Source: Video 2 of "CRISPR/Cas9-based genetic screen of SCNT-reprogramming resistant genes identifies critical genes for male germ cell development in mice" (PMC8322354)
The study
The authors inject Cas9 mRNA and guide RNAs into C57BL/6N mouse zygotes to disrupt selected testis-expressed genes, then examine the adult founder males directly: testis size and histology, sperm movement and shape, and in vitro fertilization.

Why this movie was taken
It belongs to the sperm test. The sperm mass is taken from the epididymis of an adult founder male, placed in a drop of human tubal fluid (HTF) medium and left to swim up and capacitate; the drop is viewed after about 1 h of incubation. From the text and file order, this is sperm from an sgCox7b2 founder (Cox7b2 encodes a subunit of mitochondrial cytochrome c oxidase); Supplementary Video 1 is the control. The frames carry no label to confirm this. One field, 800 by 600 pixels; no fluorescent marker is mentioned and sperm appear bright on a dark background. Imaging mode, frame interval and scale are not stated.

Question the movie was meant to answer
How are the sperm distributed in the drop, and do they move, and how?

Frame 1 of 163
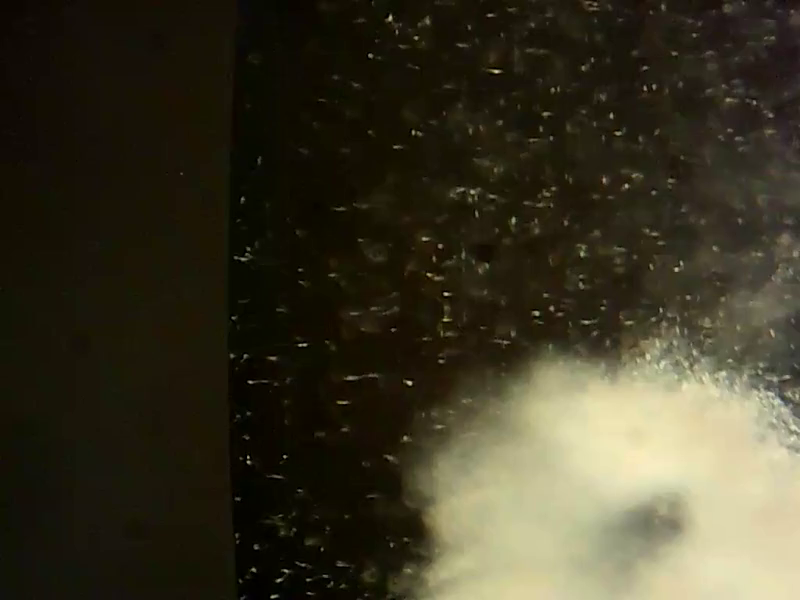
The cells here are mature mouse sperm, released from the epididymis as a dense mass into a drop of HTF. Epididymal sperm are stored nearly quiescent; bicarbonate and calcium in such media normally raise cAMP through soluble adenylyl cyclase, and dynein motors then bend the flagellum using ATP. That ATP comes from mitochondria wrapped around the midpiece and from glycolysis along the principal piece; in laboratory mice, vigorous motility needs both [PMC9445201]. If this is the sgCox7b2 founder, the movie probes whether disturbing a cytochrome c oxidase subunit weakens swimming, with two cautions: glycolysis of the glucose in HTF may partly mask a respiratory defect, and a founder can be mosaic, so its sperm may differ in genotype.

After about an hour, the population is split. Many sperm remain in the mass, packed too tightly to resolve, with single cells distinguishable only along its fringe. Many others lie separately through the medium, as far as the drop's edge, most of the elongated ones lying across the gap rather than along the edge, although oblique lighting could favour cells in that orientation. Free sperm are therefore not confined to the mass, which fits outward swimming by at least some of them. Spreading when the mass was deposited, or later fluid flow, could also carry immotile cells there, so this single frame cannot establish motility; independent displacement or flagellar bending in later frames would.

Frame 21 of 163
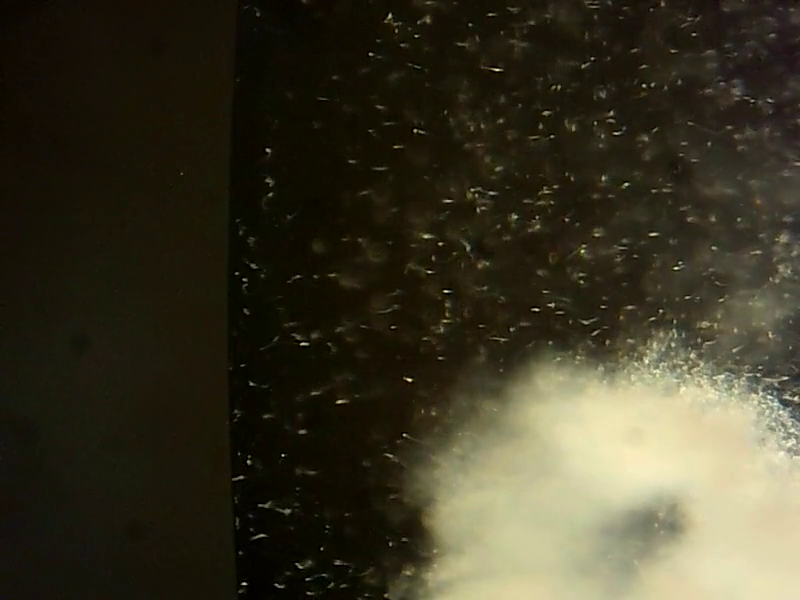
Some free sperm are clearly swimming, while most of the others barely move. Between the mass and the drop's edge, one elongated cell follows a smooth arc away from the edge, advancing more than its visible length over the interval, while other sperm travel toward the edge on crossing paths. A common current cannot carry neighbours in opposite directions this way, so these cells are almost certainly driven by dynein-powered bending of their flagella. Each picture is held for about three frames, so the apparent pauses are not pauses in swimming.

Most cells in the open medium farther from the edge keep nearly the same positions relative to one another. Low ATP, death or a beat too weak for thrust could each hold a sperm back, and mosaicism could mix competent and impaired cells.

The mass keeps its shape, with no visible burst of cells leaving it. The presence of both swimmers and non-swimmers does not by itself show a Cox7b2 defect.

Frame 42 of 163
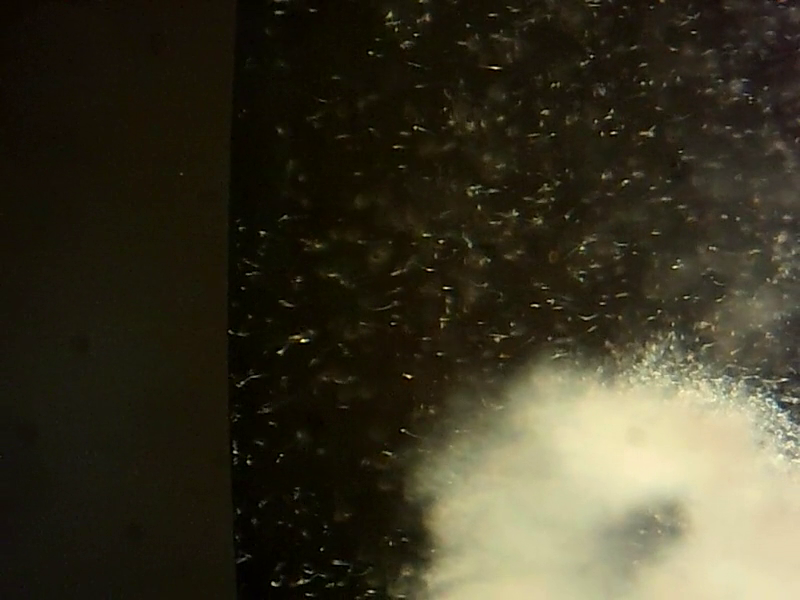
Both behaviours continue, and near the drop's edge some sperm now show flagellar activity as well as displacement. One elongated cell close to the edge goes from a shallow bow to a slanted line and back to a bow over about ten frames while staying at the same site, as expected of a sperm beating with little headway, though a roll or a crossing neighbour could add to the change. Elsewhere in the gap, a sperm on its way from the edge toward the open medium keeps going along its arc, tilting as it advances.

Many cells in the open medium show neither activity. One curved cell just above the mass keeps the same bow and almost the same position throughout, so its flagellum is quiescent or stalled rather than merely stuck, because a stuck but active tail would still change curvature.

The mass keeps its outline and ragged fringe, so no wave of cells disperses from it. Relative movement can be judged even without a frame interval: the swimmers cover about a body length while the quiet cells move only a small fraction of one. Reduced ATP supply remains only one possible reason for the quiet cells.

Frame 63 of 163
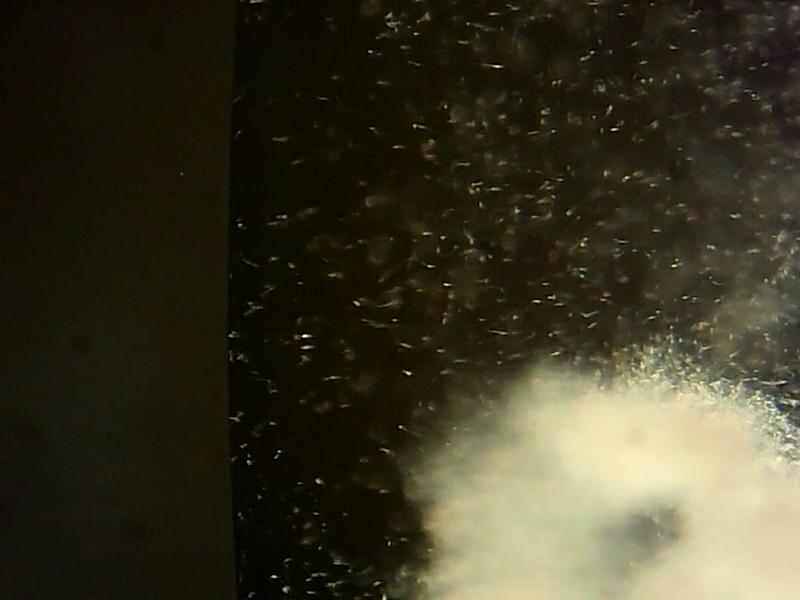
The mobile sperm are still progressing, and some at the drop's edge appear to beat in place. One keeps its bright head against the edge while its faint tail shortens, reappears and changes its arc over several pictures, probably because the boundary blocks a cell that is still bending its flagellum. In mammalian sperm, swimming near a boundary tends to keep cells there through hydrodynamic and steric effects [PMC4876399].

Farther in, a bright sperm or small clump comes along the gap, roughly parallel to the edge, and passes across a stationary pair without carrying the pair with it. The bright shape beside that pair at the end of the interval is therefore a new arrival. Another elongated sperm swims toward the edge on a separate line.

The compact cell beside the mass and many sperm in the open medium show almost no movement of their own. The mass keeps its outline and its fringe does not visibly thin or spread. Some sperm thus still make enough ATP to swim, but this cannot reveal whether respiration or glycolysis supplies it, nor whether those cells carry the mutation.

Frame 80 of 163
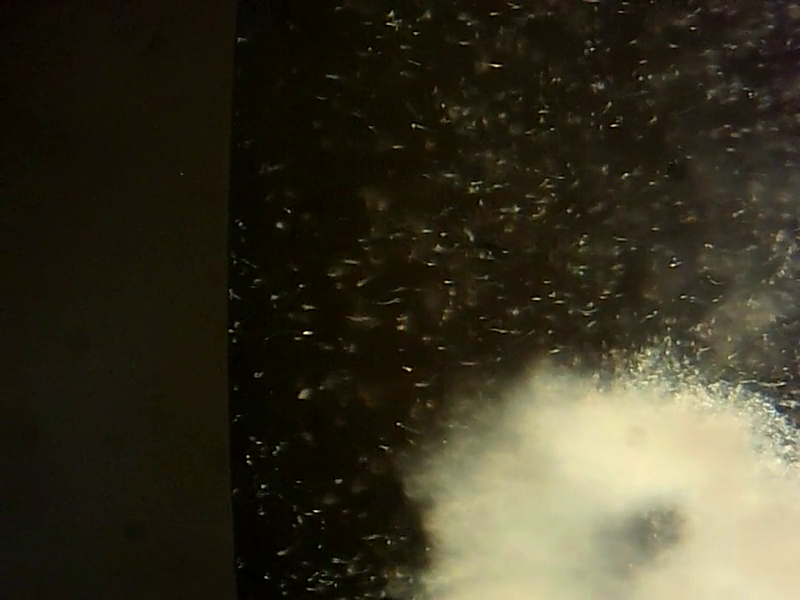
Independent swimming is now plain in several free sperm. The bright cell or small clump that reached the stationary pair leaves it behind and runs on roughly parallel to the drop's edge, covering more than a sperm's visible length over the interval while changing outline from picture to picture. Other sperm cross the gap on different headings, several of them toward the edge, so one current cannot account for their paths.

Between the mass and the edge, an elongated shape appears to change from two slender lines to a single long one. It is best read as two overlapping sperm, one of which begins to slide toward the edge, so it is weak evidence for a tail bending in place. Nearby, a smaller cell beside a fixed speck keeps altering its outline and brightness without leaving; it may be beating or rolling while held, although passing neighbours could contribute.

The compact cell beside the mass keeps its shape and almost its place, so it is immotile or too weak to detect. The mass and its fringe show no net dispersal. The free population therefore mixes propulsive, possibly held and inactive cells, and the pattern still does not isolate an effect of Cox7b2.

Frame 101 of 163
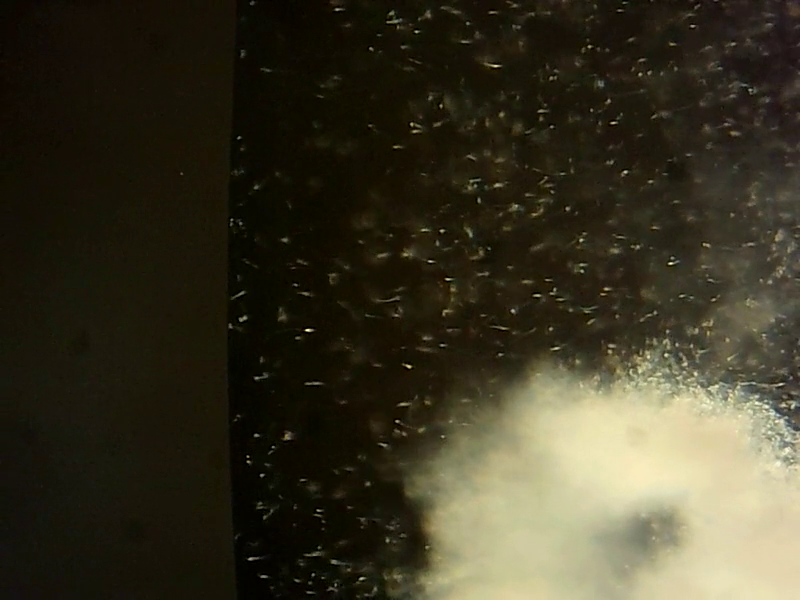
Several free sperm can now be followed along continuous paths, and their motion is swimming rather than drift. Two slender cells near the drop's edge advance toward it almost side by side, one covering more than its visible length. Another sperm crosses the gap toward the edge from close beside the mass. The bright cell or small clump also continues, first nearly parallel to the edge and then veering toward it, by more than a sperm's length. Quiet cells around it shift only a small fraction of that distance, mostly the other way along the edge, so the surrounding drift does not explain its course.

Nearby, a sperm with a bright head keeps its position, and its faint, gently curved tail holds much the same arc while visible. A slender cell closer to the mass remains short, straight and still after a companion slides away from it. Such cells are probably immotile or only weakly active, through low ATP, death or a stalled axoneme; adhesion alone would not stop the tail beating.

The mass shows no net dispersal.

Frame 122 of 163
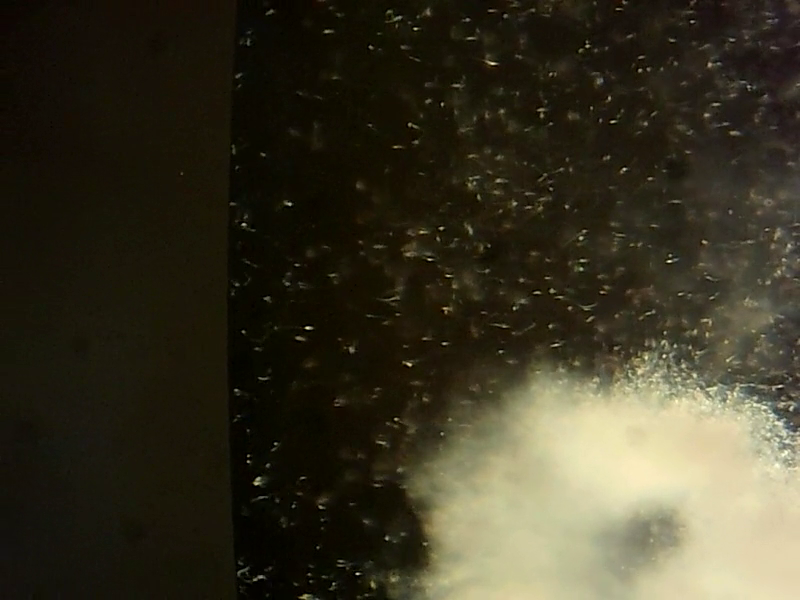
The free sperm still fall into a quiet group and a mobile group, and the bright cell or small clump belongs with the mobile one. It covers well over a sperm's visible length in the interval, along the edge and toward it, at a pace like that of other swimmers. Quiet cells in the medium creep far more slowly, mostly in the opposite direction along the edge, so propulsion explains its path better than drift. Other sperm run along the edge itself or cross the gap both toward and away from it.

Between the edge and the mass, one bright sperm barely leaves its spot. Farther in, a small cell beside a fixed speck changes outline in nearly every picture without moving away, probably because it is beating or rolling while held. The compact cell beside the mass, by contrast, keeps its shape and almost its place; a faint, nearly straight line briefly shows beside it without obvious bending, which could be a quiescent tail or a neighbour crossing.

The mass sheds no visible wave of sperm. Cox7b2 disruption could contribute to the inactivity of some cells, but neither genotype nor ATP is measured here.

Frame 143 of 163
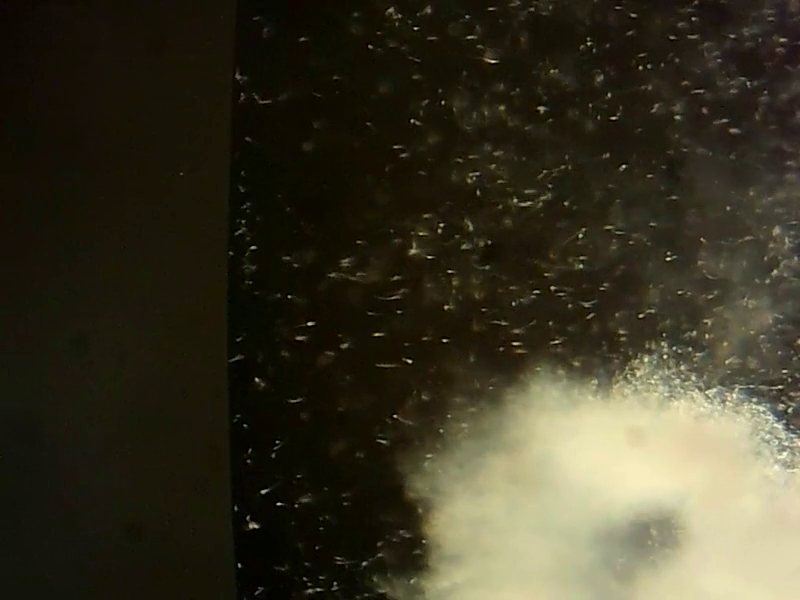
Swimming is clearest now in two sperm that approach the drop's edge. One tips alternately to either side as it advances, as expected when flagellar bending makes the head yaw, while the other comes in on a slanting path; they cross close to the edge and carry on past each other. At the edge, sperm change outline and shift along it, consistent with beating cells steered or blocked by the boundary.

The bright cell or small clump also keeps moving along the edge at nearly constant pace, more than a sperm's visible length over the interval. Its even path could look like drift, but it still outruns the quiet cells many times over and goes against the direction in which most of them creep, so it is probably propelled.

The compact cell beside the mass keeps its shape and almost its place. The line beside it brightens into a separate elongated sperm that slides slowly toward the edge, so it is not that cell's tail. Farther in, the cell beside the fixed speck keeps changing outline in place.

The mass still shows no net dispersal. The quiet cells show poor movement, but no cause can be assigned.

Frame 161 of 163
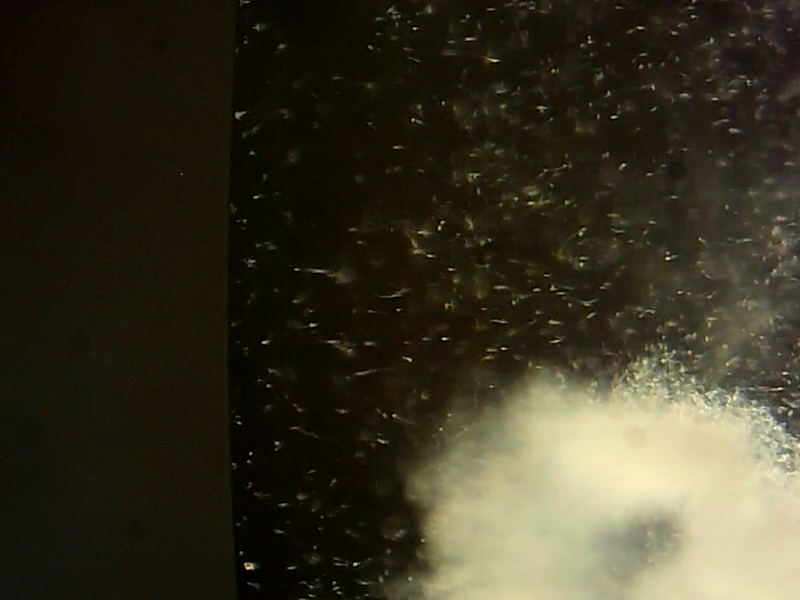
The mixture of swimming, held and inactive sperm persists to the end. The elongated sperm that emerged beside the compact cell keeps sliding toward the drop's edge, brighter end leading and faint tail trailing, tilting as it goes. It covers about half a sperm's length while the compact cell hardly shifts, so weak swimming is likelier than shared drift, although no clear flagellar wave is resolved.

The bright cell or small clump keeps its pace along the edge, again far faster than the quiet cells and against their drift, which favours propulsion. At the edge, one bright sperm holds its leading end close to the boundary while its outline changes, and others turn back into the gap. Farther along, overlapping sperm separate into a long, nearly straight form by the end, so that change of shape need not be one cell turning into focus.

The mass and its fringe keep their form and release no visible wave of cells. Many free sperm are quiet, yet several have sustained progress over many pictures. Reduced respiration could contribute to the quiet fraction, but this movie cannot separate it from death, weak axonemes or mosaicism.

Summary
Epididymal sperm swim when cAMP signalling lets axonemal dyneins spend ATP from midpiece respiration and principal-piece glycolysis; vigorous motility in laboratory mice needs both [PMC9445201]. Cox7b2 disruption should act first on the respiratory share, and ATP was not measured. At frame 1, about an hour after release, the sperm were already divided between a dense mass and many free cells reaching the drop's edge. That division persisted to frame 161, with no visible wave of cells leaving the mass.

The free sperm were a functional mixture. Dozens of continuous paths cross the medium in different directions, toward, away from and along the edge (frames 1–161), so some sperm swim progressively. Some at the edge, and one beside a fixed speck (about frames 57–155), change outline in place, probably beating while held. Most bright cells in the open medium do neither: roughly four in five only creep together, by about half a sperm's visible length over the whole movie.

A bright cell or small clump followed from frame 63 to 161 moves about twenty times faster than these quiet cells and against their drift, so it is probably propelled.

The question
Distribution is clear: sperm occupy a persistent dense mass and are also dispersed to the drop's edge (frames 1, 42, 80, 122 and 161). They do move, in three ways. A minority swim along straight or gently curved paths, about one visible sperm length or more per 20 frames, some rocking from side to side (frames 122–143). Some stay in place while their outline changes. Many, especially in the open medium, are only carried.

The control (Supplementary Video 1) looks very different: free sperm fill the drop densely and almost the whole field rearranges within a few pictures, whereas in the open medium here the pattern stays recognizable throughout. This fits fewer dispersed and fewer motile sperm in this drop. It is one drop against one, with sperm number and position of the view unmatched, and this file shows neither genotype, frame interval nor scale. It therefore suggests reduced motility, not complete immotility, and cannot attribute it to Cox7b2. The waveform is sampled too coarsely to judge hyperactivation.

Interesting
First, the quiet sperm drift in organized layers. Those in the open medium creep one way along the drop, while the mass and its fringe slide mostly the opposite way, each by about half a visible sperm length between frames 1 and 161. Opposite directions argue against simple stage movement and for slow counterflow, perhaps convection, carrying inactive cells. I am confident of the displacement, less of its cause. Beads and killed sperm in an oil-covered, temperature-controlled drop would test it.

Second, most elongated free sperm (about 85%) lie roughly across the gap, perpendicular to the drop's edge. The control shows nearly the same bias, and here swimmers travelling along the edge tend to look dimmer, so directional lighting probably explains much of it. Rotating the illumination would test this.

Third, the quiet fraction falls toward the boundary: more than four in five bright cells are quiet in the open medium, but only about a third in the strip along the edge, although crowding makes fast cells there harder to follow. Along one stretch sperm are also denser at the edge than just inside it. Swimmers reaching and following boundaries, as in other mammals [PMC4876399], would sort motile cells this way, leaving passive ones behind. I am moderately sure. Tracking live and immobilized sperm, genotyped individually, with glucose present or replaced by pyruvate and lactate, would test motility and its energy source.

